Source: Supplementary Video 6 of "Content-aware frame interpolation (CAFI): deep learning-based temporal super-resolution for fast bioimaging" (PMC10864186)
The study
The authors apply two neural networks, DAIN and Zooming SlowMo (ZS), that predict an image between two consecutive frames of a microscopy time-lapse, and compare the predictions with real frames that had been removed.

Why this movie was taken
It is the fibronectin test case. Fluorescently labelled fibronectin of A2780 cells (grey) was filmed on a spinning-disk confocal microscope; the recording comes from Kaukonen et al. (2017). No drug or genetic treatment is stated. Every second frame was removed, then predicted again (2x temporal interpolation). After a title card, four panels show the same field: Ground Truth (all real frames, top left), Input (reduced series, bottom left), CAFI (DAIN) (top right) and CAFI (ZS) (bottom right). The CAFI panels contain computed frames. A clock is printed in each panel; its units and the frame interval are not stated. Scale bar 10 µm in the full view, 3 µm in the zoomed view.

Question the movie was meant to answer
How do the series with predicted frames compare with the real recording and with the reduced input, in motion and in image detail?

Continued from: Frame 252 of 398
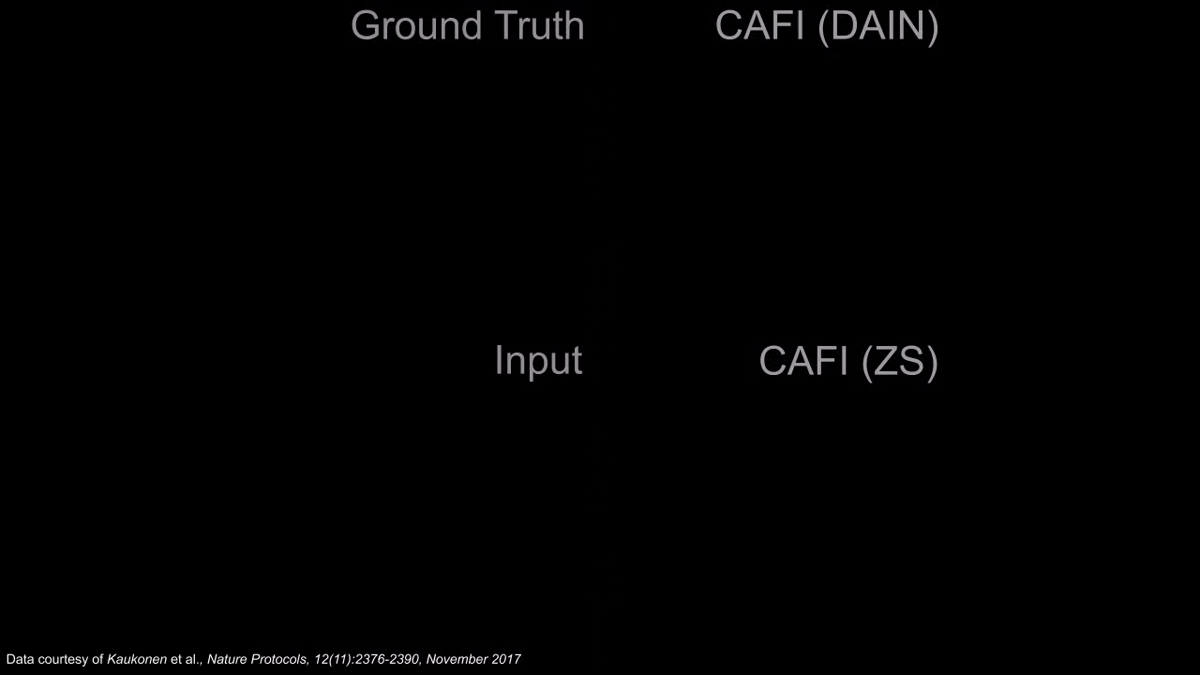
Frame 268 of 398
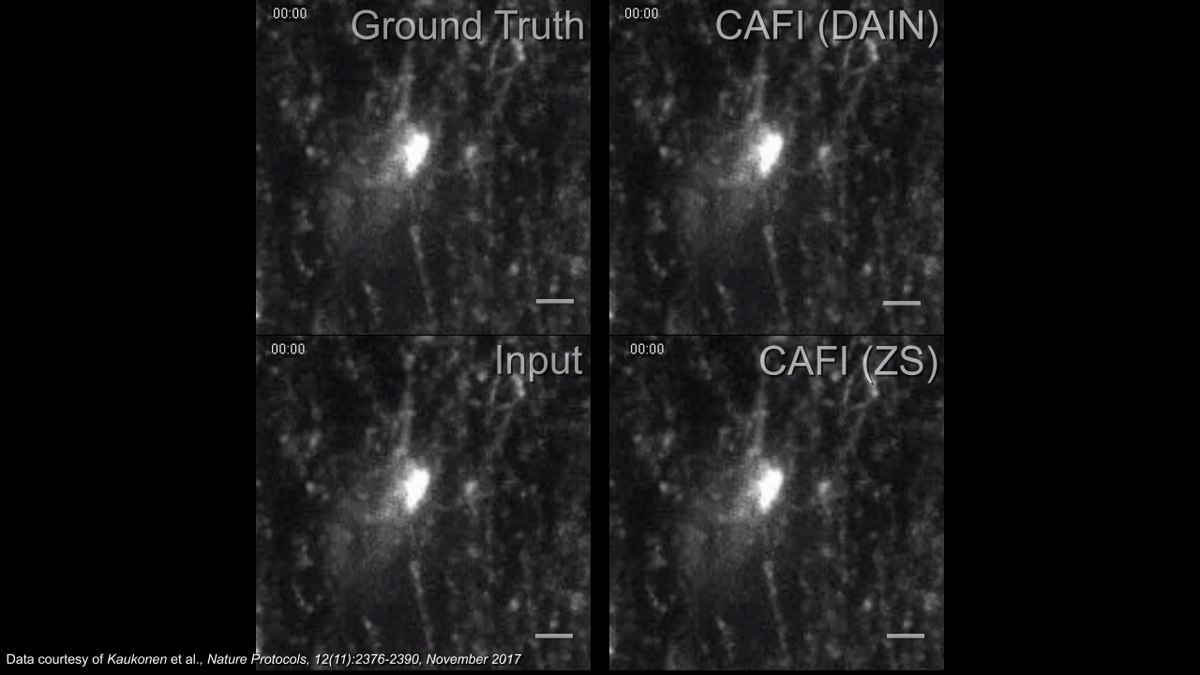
The matrix has not remodelled between these frames: the clock is back at 00:00, so this zoomed replay shows fibronectin before the later bundles formed. The field is probably centred on the bright, haloed focus noted at the start. At this scale the focus is a dense, elongated fibronectin mass about 4 µm long and 2 µm wide. That is too large for a single ordinary endosome, so if cells have taken it up it would have to be a cluster of compartments; an extracellular aggregate fits as well.

A straight fibril runs toward the mass from one end and another lies in line beyond the other, so it may be a node where strands meet and tension could gather fibronectin. A fan of diffuse signal spreads several micrometres to one side, where discrete fibrils are scarce, which may be a cell's edge or out-of-focus matrix. Beaded strands and spots fill the surroundings.

The panels match closely, but they only show the starting point, so neither network's motion prediction is tested yet.

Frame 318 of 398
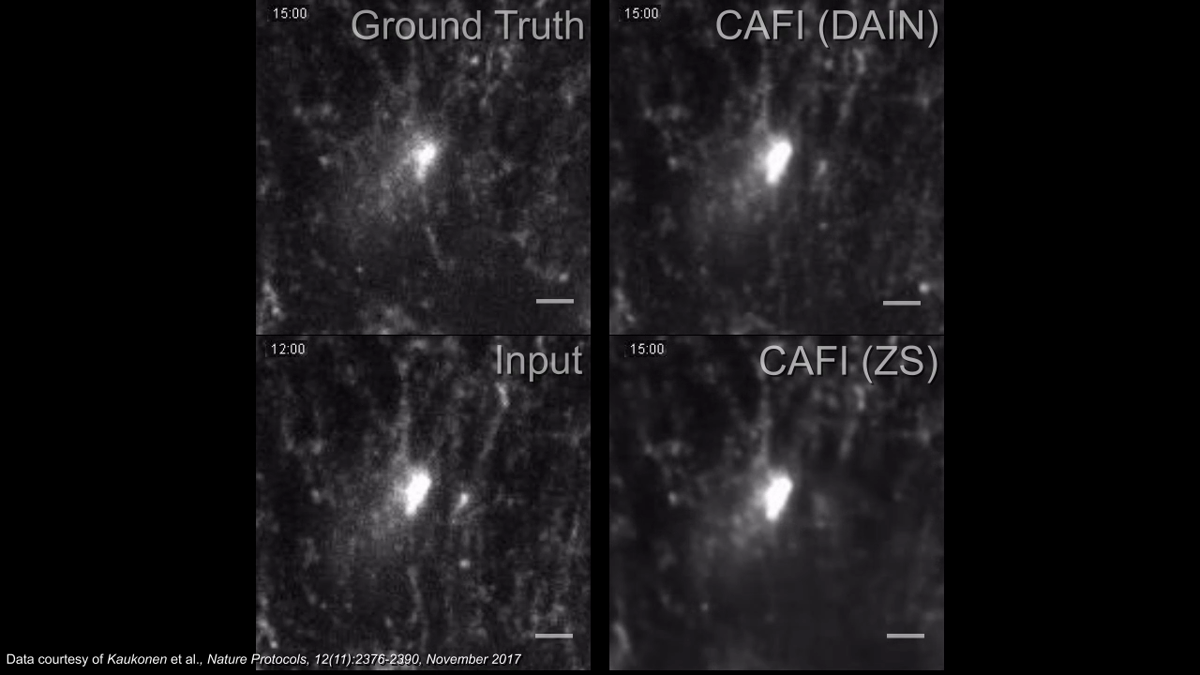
The advancing cell front reaches the fibronectin beside the dense mass in one abrupt step. In the real recording, the mass and the fibril beyond it stay largely in place from 00:00 to 12:00, while clumped fibronectin appears at the field's edge by 12:00. At 15:00, a broad area beyond the mass has lost most of its beaded strands, with a ragged fibronectin rim along one side. The fibril has shifted by more than 1 µm, tilted, and lost its far end, probably because cell traction or protrusion moved its attachments.

The mass shifts by about 0.7 µm, and its brightest part shrinks to about half its area. In the authors' z-series of this field (Supplementary Video 11), a neighbouring section at this stage still shows it bright, so the loss is probably a tilt or movement partly out of this confocal section rather than uptake. The diffuse fan persists beside it.

Against this real 15:00 frame, both networks place the mass well but keep it too large and bright, and lose the displaced fibril. DAIN retains faint strands in the cleared area; ZS smooths them into haze.

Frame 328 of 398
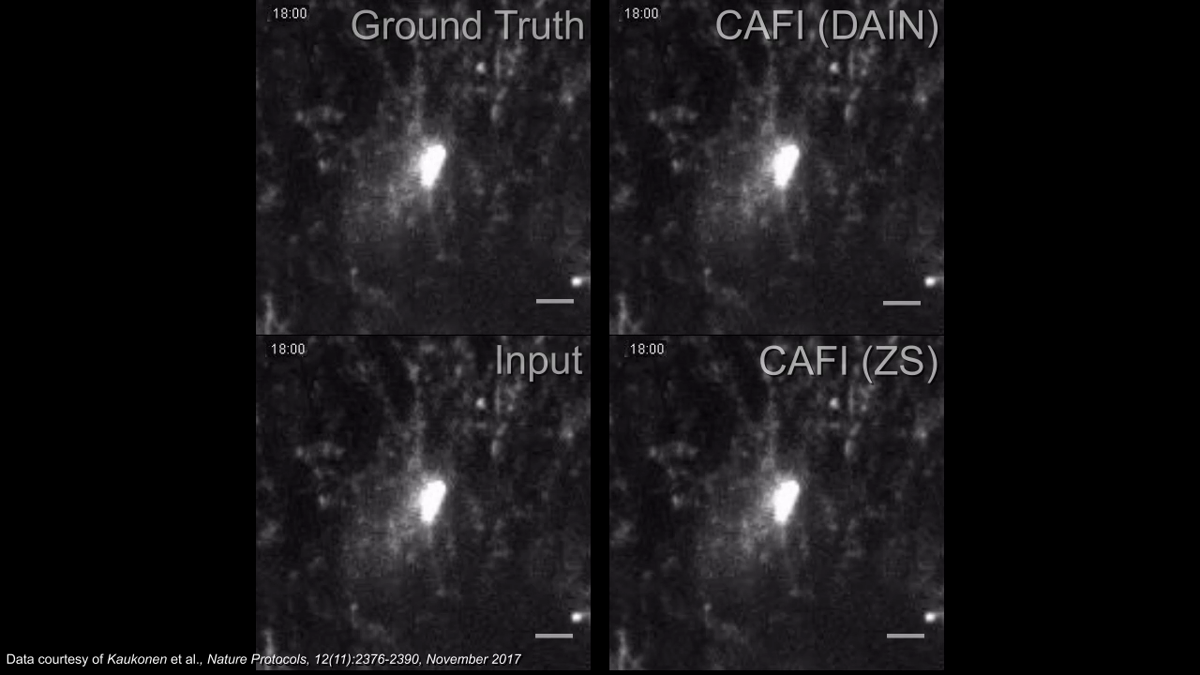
The cell front keeps clearing or displacing fibronectin beyond the dense mass, and the mass now shifts toward the cleared area. Between the real frames at 15:00 and 18:00, the ragged rim largely disappears and the tilted fibril fades to a faint trace below the mass. A compact bright spot remains at the field's edge, probably fibronectin gathered at the front, perhaps the shoulder clump seen in the full view. The mass has moved about 1 µm in this step, which fits traction through attached strands, although a push by the cell body is also possible.

The mass is large and bright again, so its dimming at 15:00 was temporary. This argues against uptake and degradation at that point and favours a brief tilt or movement partly out of the confocal section. Both networks had therefore missed a dip that the retained frames at 12:00 and 18:00 did not contain. Their match at 18:00 is no test, because that real frame was in the input.

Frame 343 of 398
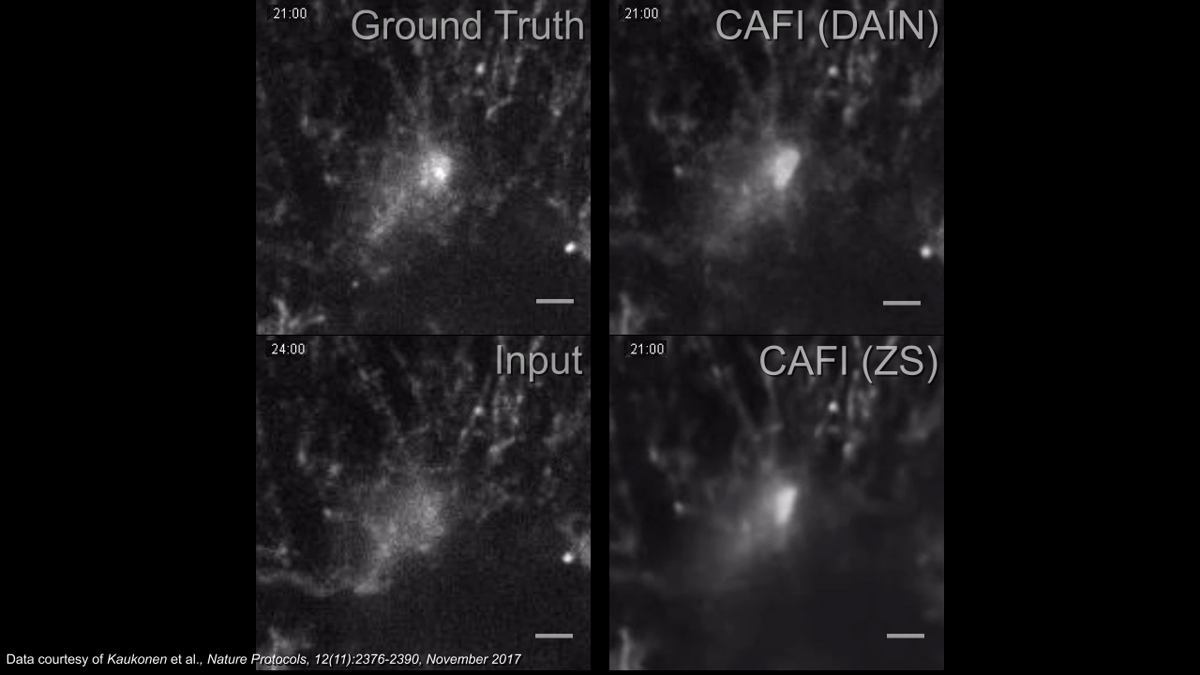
The advancing cell front now overruns the site of the dense fibronectin mass. In the real 21:00 frame, the mass has shrunk to a small core in a haze that trails along the edge of the widened cleared zone. By the retained 24:00 frame only haze is left, while a curved bundle has appeared, ending at the haze's far tip. The bright spot at the front moves about 3 µm and then 2 µm forward, so it is probably fibronectin carried with the advancing edge. Strands ahead become straighter and fan toward the haze, as tension would do, but they also sharpen, so movement in depth may contribute.

The mass itself has probably not dispersed: in the authors' z-series (Supplementary Video 11), a neighbouring section at about this stage still shows it compact and bright. The arriving cell most likely displaced it out of this section.

At 21:00 both networks keep the mass too elongated and its core not bright enough, and place it about 0.5 µm short of its real position. DAIN places the moving spot well, whereas ZS loses it and smooths the front.

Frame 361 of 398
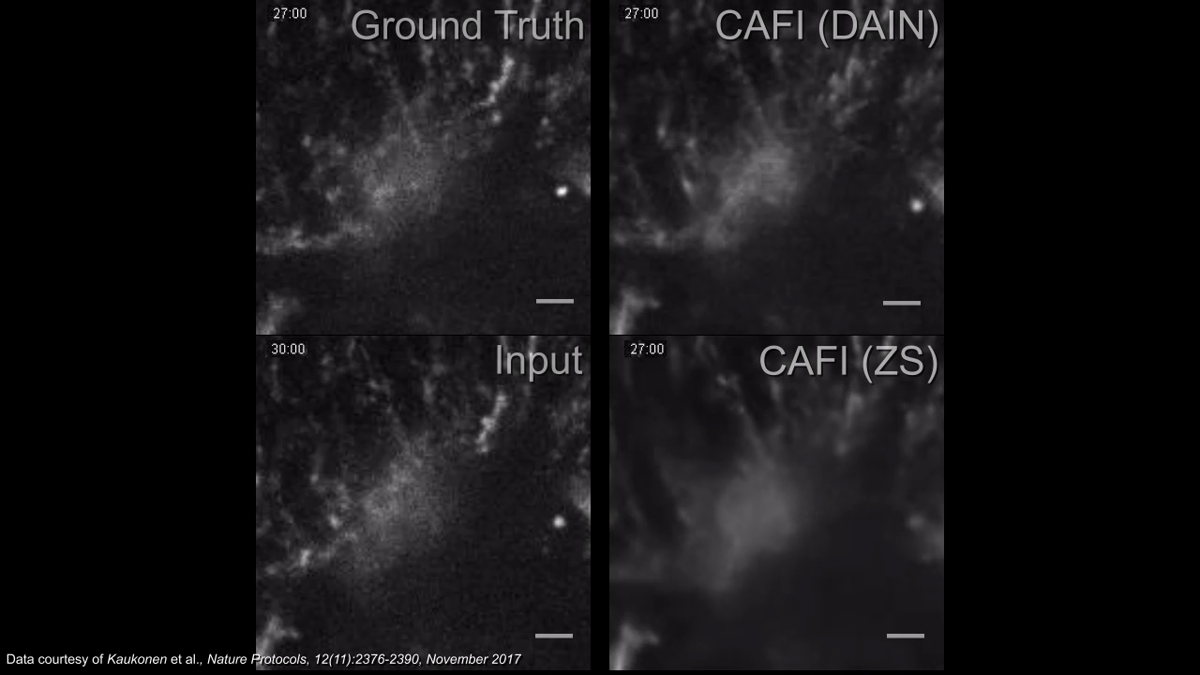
The cell front moves on by about 3 µm between 24:00 and 27:00 and by about 2 µm more by the retained 30:00 frame, with the cleared area growing more slowly in the second step. The bright fibronectin spot moves about 2.5 µm with it at first, but only about 0.5 µm more by 30:00, so it begins to fall behind the front. Several beaded strands on the cleared zone's margin give way to one thick, kinked streak about 4 µm long; integrin-linked traction probably bundled them, although movement in depth could contribute. The curved bundle also shifts forward and becomes beaded, still tilting by 1–2 µm at 30:00.

The dense mass has not returned to this section: only a fainter haze persists at both times, unlike the brief dip at 15:00. A stack from the authors' z-series (Supplementary Video 11) that matches the 30:00 frame shows the mass bright and compact a few sections away, among fibrils that still run through the cell's position at that depth. The cell has therefore passed over or under it, and the haze is its out-of-focus light.

DAIN puts the spot halfway between its 24:00 and 30:00 positions, about 1 µm behind the real one, as expected if uneven motion is treated as steady. It also misses the streak; ZS blurs the spot, streak and bundle.

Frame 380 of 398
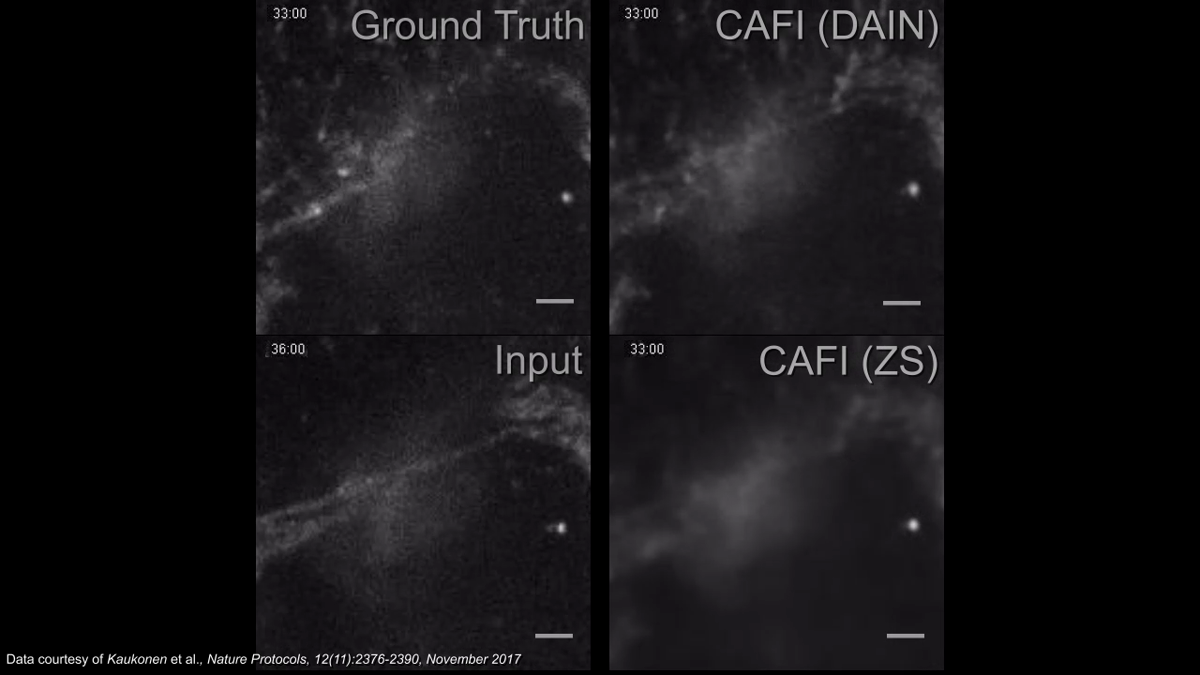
Fibronectin along the cell front is exchanged for different strands between 30:00 and 33:00, probably because the matrix there moves in depth as the cell advances. At 33:00 the kinked streak is no longer recognisable and only a thin, patchy arch caps the expanded cleared zone, while the irregular flank bundle has become a straight strand. By the retained 36:00 frame that strand has shifted a few micrometres forward and runs without a break into a thick curved band. Straightening fits integrin-linked actomyosin tension, but strands ahead fade too, and similar bundles already lay in adjacent sections of the z-stack that matches 30:00 (Supplementary Video 11). Gathering of the streak into the band is not shown, because its path cannot be traced.

The bright spot slips back about 1 µm, then partly returns, while the rim lies well ahead. It is no longer riding the edge; it may be snagged, or inside the cell.

DAIN blends the old streak with the later band, ZS blurs the strands, and both miss the spot's detour by nearly 1 µm.

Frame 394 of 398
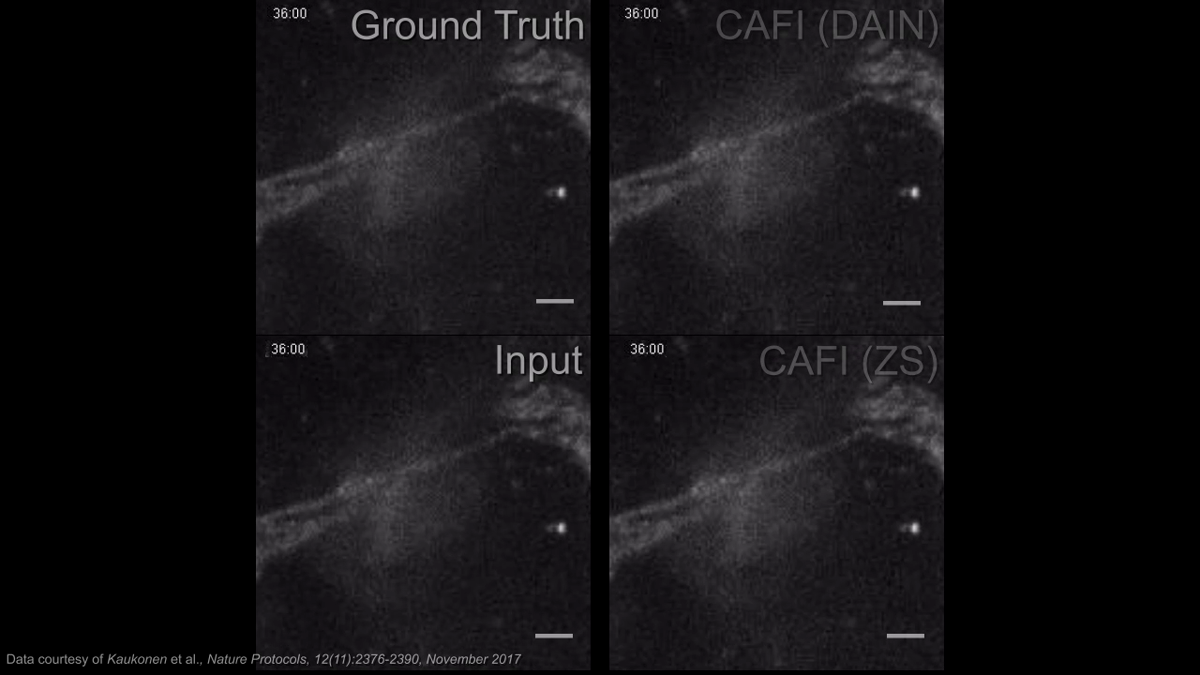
The real recording now reaches 36:00, the fibronectin state already seen in the retained input frame, so no further step is added. The cleared zone is still bounded by the taut strand running into the curved band, which fits a cell front holding fibronectin under integrin-linked tension, but without a later frame, stable load and imminent recoil cannot be told apart.

The bright spot, compact at 33:00, now has a small, dim companion beside it, and a few faint spots lie in the cleared zone. These could be internalised fibronectin or fragments above or below the cell. The haze crosses the strand, as expected if it is out-of-focus light from the dense mass lying at another depth.

All panels match because 36:00 was retained. Across the movie, DAIN looked sharper than ZS, but its sharp strands were no more faithful: in the zoomed view, the fine texture of ZS matched the real withheld frames slightly better. Neither recovered abrupt reorganisation that occurred between retained frames.

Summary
Fibronectin fibrils form an elastic network. In other adherent cells, integrins connect such fibrils through talin and vinculin to contractile actomyosin (PMC9462884), so pulling bends, gathers and straightens them. Only fibronectin is labelled here, so the cell is inferred from a moving, fibre-poor wedge in one section of a thick, layered matrix.

At 00:00 the matrix is already assembled, with parallel fibrils ahead of the wedge. Its tip holds until about 09:00; fibronectin ahead crumples by 12:00, and the cleared zone pushes forward at 15:00. A clump gathers at the front by 18:00. By 24:00 fibrils fan toward the tip, and a dense fibronectin mass in the front's path has become haze. The front creeps on to 30:00, then jumps nearly 5 µm at 33:00. By 36:00 a straight flank strand joins a thick curved band over the tip, about 30 µm from the starting point.

Distant fibres move little, which argues against stage drift and fits local traction by a migrating cell. A z-series of the same field (Supplementary Video 11) shows that much apparent loss and sudden bundling is matrix passing through the focal plane: at the 30:00 stage the mass and parallel fibrils persist on one side of this section, and similar bundles already exist on the other. New fibronectin deposition was not demonstrated.

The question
The movie answers partly. Both networks remove the input's stepwise display and keep slowly moving structures roughly in place, but neither recovers abrupt remodelling. Only withheld time points test them. At 15:00 both miss the displaced fibril and the dense mass's shrinkage; at 21:00 both keep the mass too elongated; at 27:00 DAIN places the bright fibronectin spot about 1 µm behind; at 33:00 DAIN blends earlier and later strands, while ZS blurs them. DAIN looks sharper, but in the zoomed view ZS agrees slightly better with the real fine texture (correlation 0.39–0.59 against 0.20–0.53). Matches at 18:00 and 36:00 prove nothing, because those frames were retained. One field cannot rank the methods generally.

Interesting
First, the front advances unevenly: almost still until 09:00, about 16 µm from then to 18:00, under 1 µm by 21:00, 2–3 µm per step to 30:00, then nearly 5 µm. This could reflect tension building until attachments fail, or a cell squeezing between matrix layers. The uneven motion is clear in this section; the cause is uncertain. Labelled actin and paxillin, traction microscopy and myosin inhibition would test it.

Second, the dense mass shrinks at 15:00, recovers at 18:00, and is haze by 24:00, yet the z-series still shows it bright and compact in other sections. The best reading is displacement in depth by the arriving cell, not dispersal or uptake. A membrane label in the same z-stacks would show whether the cell passes over or under it.

Third, the bright spot travels with the front until about 27:00, lags by 30:00, slips back about 1 µm at 33:00, and has a dim companion at 36:00. It may be a snagged fragment or internalised fibronectin. Confidence is low for either. Labelled α5 integrin and Rab markers, plus quenching of extracellular fluorescence, would separate them.

